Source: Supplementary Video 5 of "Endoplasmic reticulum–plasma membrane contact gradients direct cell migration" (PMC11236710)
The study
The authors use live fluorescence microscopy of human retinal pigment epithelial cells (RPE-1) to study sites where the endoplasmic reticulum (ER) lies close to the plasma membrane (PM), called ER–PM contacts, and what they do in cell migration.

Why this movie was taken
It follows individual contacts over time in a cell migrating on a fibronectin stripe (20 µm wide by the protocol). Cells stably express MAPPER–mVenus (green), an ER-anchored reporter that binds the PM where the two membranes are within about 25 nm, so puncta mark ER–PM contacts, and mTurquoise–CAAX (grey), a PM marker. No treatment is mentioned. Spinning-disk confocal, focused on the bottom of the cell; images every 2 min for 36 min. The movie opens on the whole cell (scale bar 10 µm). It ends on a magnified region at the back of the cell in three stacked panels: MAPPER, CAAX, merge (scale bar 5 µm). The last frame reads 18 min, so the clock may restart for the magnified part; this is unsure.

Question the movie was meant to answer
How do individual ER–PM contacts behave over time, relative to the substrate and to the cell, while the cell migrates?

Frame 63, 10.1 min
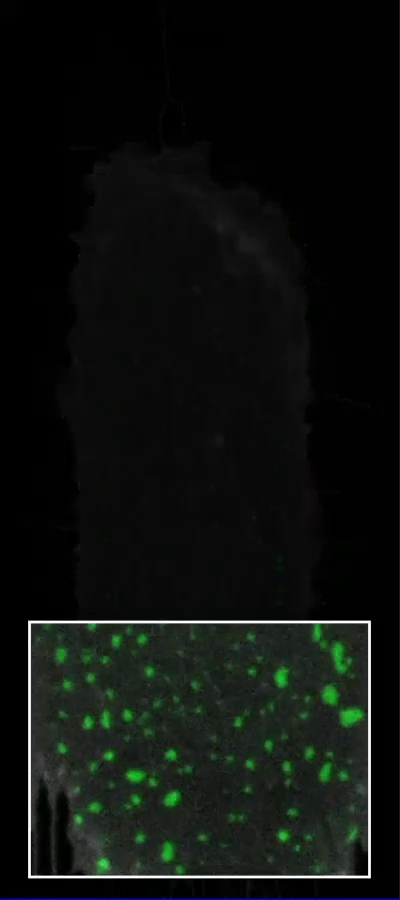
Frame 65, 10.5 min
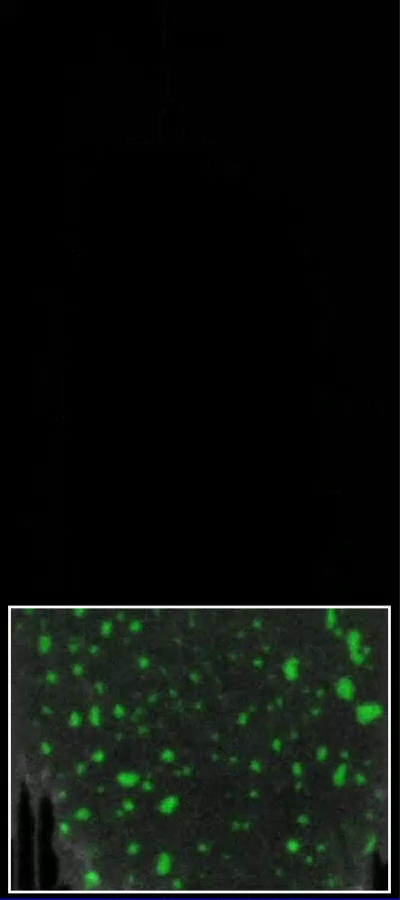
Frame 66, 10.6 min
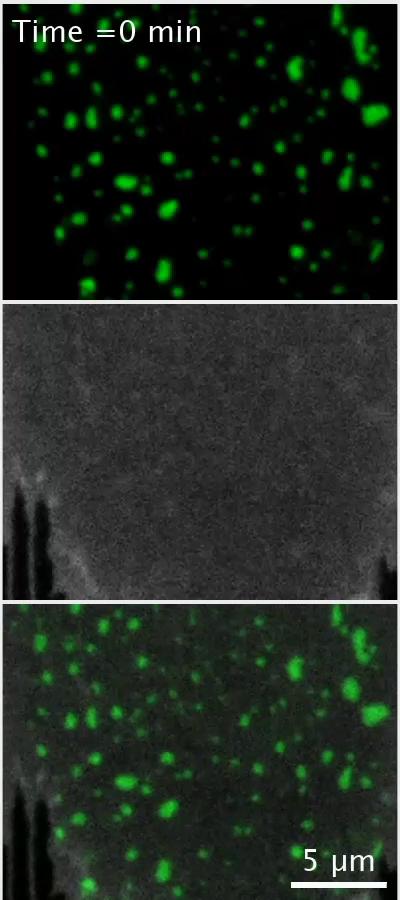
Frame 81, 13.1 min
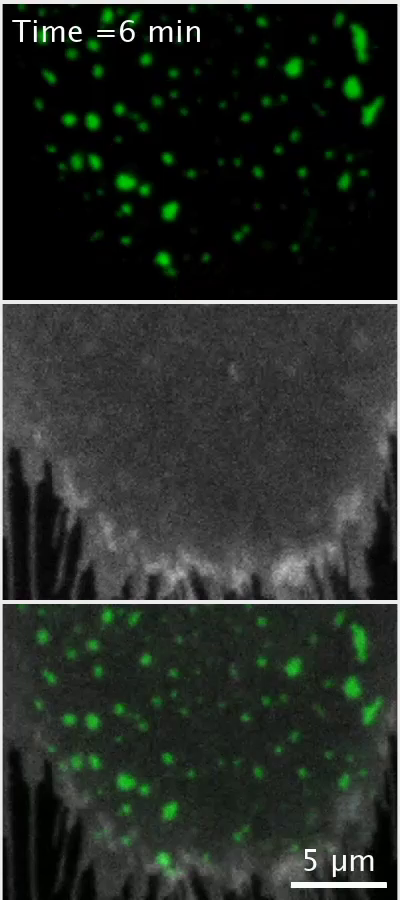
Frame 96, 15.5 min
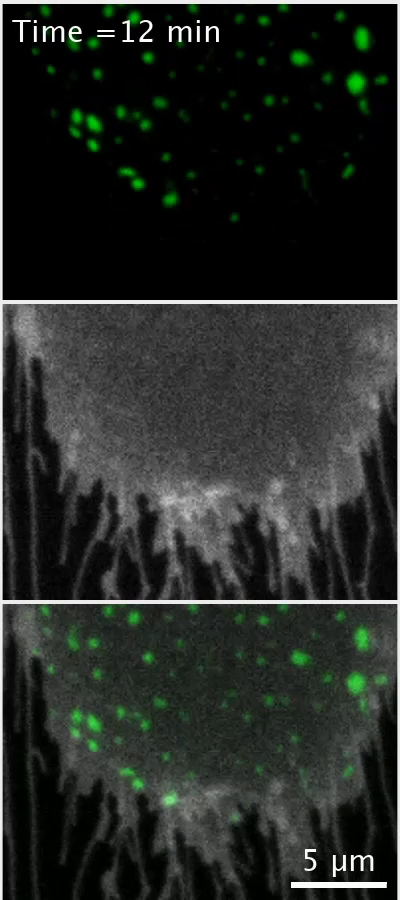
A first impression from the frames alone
Contacts switch abruptly from fixed to slipping, and one appears to tear into a forward and a stationary piece. Seen: the more forward of the two contacts stays within about 0.1-0.2 µm of one spot from 0 to 10 min, then shifts roughly 0.6 µm by 12 min and over 1 µm more by 14 min, as the CAAX-rich margin reaches it. The hinder one creeps about 0.6 µm by 6 min and by 8 min is two puncta. The rear punctum stays put until 10 min and is then lost. The front punctum is no longer separate at 10 min, when the next contact gains a shoulder on that side. Inference: one ER patch may be linked both to the substrate and to the moving cortex, so that it is pulled apart, and its front piece may join the neighbour. An all-or-none release would mean a threshold in the anchor rather than gradual drag. The notes describe splitting, but not the different fates of the pieces or the sharp onset of sliding.

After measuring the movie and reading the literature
Rear membrane contacts hold, then some slide
Contacts between the endoplasmic reticulum and the outer membrane mostly stay put until the cell's retracting rear reaches them, after which many that can still be followed slide forward and many others are lost; whether one of them tore apart could not be settled.

In a migrating RPE-1 cell, ER-PM contacts keep their place on the substrate while the cell moves over them. The first reader saw two large rear contacts depart from this: one seemed to release suddenly, the other to tear, its front part joining the neighbour.

What cannot be decided comes first. A sudden release cannot be tested with images 2 min apart: mean onset steps of 0.06, 0.35 and 0.57 µm fit either instant release at a random moment or gradual pick-up, and a ramp predicts steps only slightly better than a switch. My first step sizes were also inflated: random sideways partners gave a median forward step of 0.193 µm inside the rim, against 0.299 observed.

With strict links the pattern survives as counts. Of 216 linked contact-intervals 1-5 µm ahead of the CAAX-rich rim, 202 held within 0.2 µm. Of 34 linked more than 1 µm inside it, 21 moved forward and none back, about 4.9 forward expected by chance; 13 held, and 89 of 123 could not be linked because they were lost, ambiguous or too fast. A forward bias near the edge also appears in Video 6, another cell, and in Video 1, the same cell later, without the null test.

The forward contact follows this: within about 0.2 µm for 10 min, including two images inside the rim, then 0.53 µm. Its next step, 1.43 µm, depends on one long link.

The tear is one event. The hinder contact was already a large body with a tail at 6 min, separate spots lay behind it at 4 min, and the rear punctum at 8 min has the tail's fitted volume (8,251 and 8,028). Two contacts sliding in file is the simplest reading, about 0.55; but it needs a 1.4 µm jump with 57% loss, and the links are not unique. A tear stays at about 0.25. Joining is contradicted: the neighbour's shoulder is largest at 0 min, and its signal falls x0.73 when distant contacts fall x0.81.

No adhesion, actin, myosin or general ER marker is present, so cause is untested. The source paper reports stationary contacts and mean speeds per cell; I found no speed against distance from the rear. Sliding and dissolution of junctions during tail withdrawal were reported in 2013 in PANC-1 cells (PMC3632088, n=14). Anchoring to focal adhesions is known at the front of Caco-2 cells (PMC10917420). What remains new is small: in one cell, forward movement becomes common only after the rim has passed over a contact.

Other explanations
1. One ER patch torn between substrate and cortex (first reader). For: the rear punctum at 8 min is only 0.42 µm from the 6 min main body and moves about 0.15 µm by 10 min. Against: already two bodies at 6 min; the 8 min parts sum to 21.6k of 38.7k. About 0.25. One event, n=1.
2. A new or unrelated contact at the front position while C2 shrinks. For: contacts turn over (mean tracked lifetime 1.78 min, ED Fig. 5h). Against: a bright new contact inside the rim would be unusual (inference). About 0.20.
3. All-or-none release. For: C1 held for two images inside the rim; 0.06, 0.35, 0.57 µm is what sliding that begins at a random moment in a 2-min interval would give. Against: ramp fits slightly better. Selection of the first large step sharpens the onset, and mixed thresholds can mimic a ramp. Undecided, about 0.4.
4. Wrong links producing apparent sliding. A real concern: it explains much of the loose-link step size (null median 0.193 of 0.299), but not the strict forward counts.
5. Focus change or membrane lifting at the rear: may explain fading; cannot be excluded with one focal plane.
6. Stage drift or encoding: rejected, drift is 0.14 µm per step or less and contacts ahead hold.

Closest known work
PMC3632088 (Dingsdale 2013, opened) is nearest: 'long distance sliding and dissolution of ER-PM junctions accompanied the tail withdrawal' in PANC-1 cells with YFP-STIM1 (Fig. 1B, n=14), positions tracked at 2-min steps. Same: sliding and loss at a retracting rear. Different: store-depleted cells, STIM1 instead of MAPPER. Left as new: only a rough statement, from one cell, of where sliding begins relative to the rear rim.
PMC10917420 (Siegfried 2024, opened): ventral MAPPER foci immobile on the substrate at the front of Caco-2 cells and anchored to focal adhesions through VAPA. A possible anchor, shown elsewhere; no rear sliding in the passages read.
PMC11236710 (source, opened): stationarity only.
PMC6658532 (septins at ER-PM junctions): search listing only, not opened.

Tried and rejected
Stage drift. Joining, by shoulder fraction and signal. Bright contacts resisting more than dim: medians 0.28 (n=38) and 0.30 µm (n=57), no difference, on loose links. Loose-link step sizes as a speed profile: withdrawn after the sideways-shift null; they also depend on the gate (median beyond 2 µm 0.30, 0.47, 0.58 µm at gates of 12, 20, 28 px). Track counts under loose links (23 of 27 overrun tracks net forward above 0.3 µm at 20 px, 14 of 18 at 12 px) are not used for the claim. Step versus ramp: not decisive. First outer-edge mask followed retraction fibres and was replaced.

